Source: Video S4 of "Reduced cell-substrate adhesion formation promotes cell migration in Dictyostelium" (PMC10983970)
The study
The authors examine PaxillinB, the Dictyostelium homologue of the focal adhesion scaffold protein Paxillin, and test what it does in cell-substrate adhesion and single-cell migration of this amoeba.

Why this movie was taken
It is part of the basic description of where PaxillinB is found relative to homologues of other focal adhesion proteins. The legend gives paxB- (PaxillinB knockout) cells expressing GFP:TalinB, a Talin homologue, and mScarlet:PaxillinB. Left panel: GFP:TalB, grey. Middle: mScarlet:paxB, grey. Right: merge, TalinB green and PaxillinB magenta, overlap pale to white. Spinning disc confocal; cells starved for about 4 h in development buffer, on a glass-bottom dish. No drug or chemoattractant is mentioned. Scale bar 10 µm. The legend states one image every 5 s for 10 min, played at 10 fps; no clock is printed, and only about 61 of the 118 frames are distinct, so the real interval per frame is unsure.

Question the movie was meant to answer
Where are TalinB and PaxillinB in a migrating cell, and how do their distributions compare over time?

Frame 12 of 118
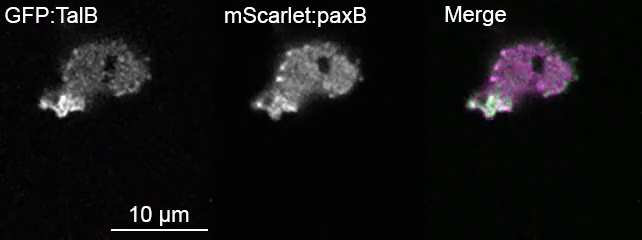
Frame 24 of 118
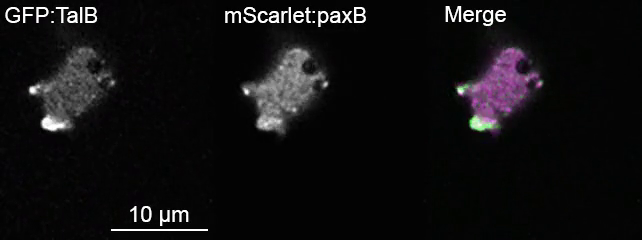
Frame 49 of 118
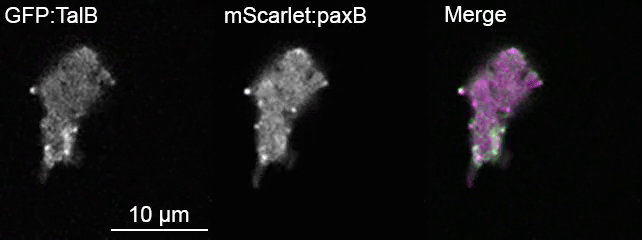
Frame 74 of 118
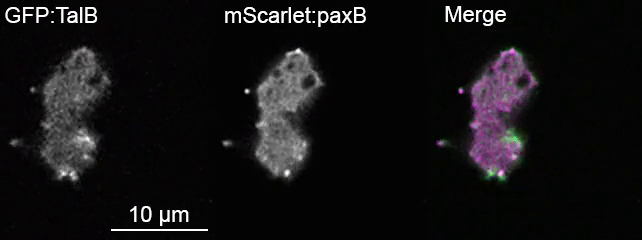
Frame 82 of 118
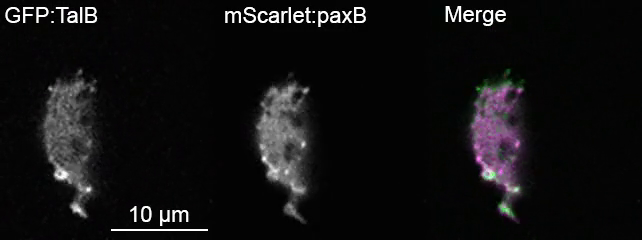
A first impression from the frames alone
TalinB pulses on and off a PaxillinB spot that stays in place. Seen: the spot holds both proteins at frame 24. TalinB is weaker at 27, strong again at 31, weaker at 49 and near background by 51-74, while the PaxillinB punctum stays bright and fixed. TalinB also brightens and dims on persistent marginal PaxillinB spots at 114-118. Inference: PaxillinB may mark a stable platform that TalinB joins in rounds, instead of both proteins assembling and leaving as one unit. This is more specific than PaxillinB simply outlasting TalinB. Small focus changes are an alternative, although steady PaxillinB argues against them.

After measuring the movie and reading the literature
Talin dims and returns at a lasting paxillin spot
In one crawling amoeba, a spot of the adhesion protein paxillin stayed in place for about 70 seconds while talin, first spread over the tip of a protrusion, dimmed and then returned once as a tight dot before fading to a weak trace.

This rests on one spot in one cell, without a membrane or actin marker, so cause is untested.

A paxillin (PaxB) spot forms at the tip of a short side protrusion and stays put while the protrusion fails and the edge draws back, leaving it outside the cell margin. Removing repeated images leaves 61 time points; matching Figure 2E's insets to frames 74-80 puts them 5 s apart. PaxB lasts about 70 s, of the order published for PaxB foci.

TalinB is bright over the site at 24-25, dim at 26-28, a sharp dot at 29 and 49, and a trace by 52-54, with a weak rise at 74. Its local excess goes 218, 146, 88, 72, 118, 206, 177, 124, 105, 67, 52, 48, then 91, 62, 40; one rise and fall does not fit (residual five times expected, p=0.005). PaxB changes far less, though it touches the display ceiling. The changing ratio is real, but 'on and off' is too strong: TalB does not reach empty background, and a trace outlasts PaxB at 77.

The first peak is mainly not a dot. In 25-27 TalB is a broad patch 1.5-2 pixels off the PaxB centre after correction; at 24 it is broad but centred. Only from about 29 is it compact and coincident. I read this as a protrusion cap followed by one focal accumulation during withdrawal, not as established cycling. By eye, three marginal spots at 109-118 follow the same order. Eight of 18 steady PaxB tracks show more than one TalB rise at p<=0.01, uncorrected, and some of those are weak; another eight are within noise.

Focus is the main doubt. An opposite spot shares the 26 dip, green edge sharpness dips at 26, and ten late spots share a trough at 115. Against it, at 27 sharpness and the opposite spot have recovered while spot 1 is lowest, and TalB changes across 143 track pairs are uncorrelated.

TalB is known to follow actin-rich protrusions, and actin at PaxB spots fluctuates in Video S1, so TalB may simply follow local actin. The paper pictures this spot, PaxB-bright and TalB-poor, in Figure 2E without comment. The nearest work times IqgC, not TalB, at PaxB foci. What is left as new is one TalB return within one PaxB lifetime. Simultaneous TIRF with TalB, PaxB and a membrane or actin marker at 1 s would decide.

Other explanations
1. Repeated TalB docking on a stable PaxB platform (about 20%). For: multi-rise traces in 8 of 18 tracks; 48 to 91 at frame 74 without a PaxB rise. Against: first peak is largely the cap; the second return is one image; TalB never fully leaves.
2. Focus or green-channel change, including axial colour offset (about 15%). For: the right-margin spot (86,112) shares the highs at 24-25 and 29 and the dip at 26 (level r 0.64, n=13; difference r 0.31); green edge sharpness dips at 26 (0.12 against 0.16 at 25 and 27); body TalB rises 73 to 88 from 26 to 29. At 110-118 the mean TalB of 10 spots falls 1.14 to 0.82 (115) and rebounds to 1.07-1.10, and edge sharpness also falls in both channels near 114-116; the late cases are thus the weaker ones. Against: at 27 sharpness and the right spot have recovered while spot 1 is at its minimum; the body changes about 20% while spot excess almost trebles; over 143 track pairs difference correlation is -0.03 (SEM 0.03); spot 1 against others rho 0.23, p=0.39.
3. Noise (under 5% for the 27 to 29 rise; plausible for 8 of 18 tracks with p>0.05).
4. Bleaching: cannot explain a return. Held frames: real, affect timing only.

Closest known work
Nearest: PMC11720917 (passages opened): PaxB foci last about 98-117 s in TIRF and IqgC joins about 4 s after PaxB with similar duration. Same: partner timing at PaxB foci. Differs: not TalB, and one averaged rise and fall. PMC10983970 (source; opened): same cell, co-localisation without order. PMC12505270 (passages opened): VinB lengthens PaxB adhesions; no TalB dynamics found. PMC6449030 (passages opened): GFP-TalB in pseudopodia, cups and leading edge, following actin, excluded from retracting lobes; no paxillin match. PMC4861126 (passages opened): TalB binds Rap1; membrane cups. PMC4758609 (abstract only): oscillating actin foci. Left as new: the TalB cap, dimming and compact return on one lasting PaxB spot, n=1 spot measured.

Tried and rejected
Rejected as full explanations for spot 1: common green fluctuation, channel misregistration (about 1 px, corrected), repeated frames (removed), pixel noise (simulation). Focus is not rejected, only disfavoured. Dip-and-return prominence alone was set aside because noise inflates it in weak spots. One combined analysis returned no output and was rerun. A 10 s interval was rejected from the Figure 2E match. An earlier statement that TalB leaves before PaxB was dropped, since a TalB trace remains at frame 77.

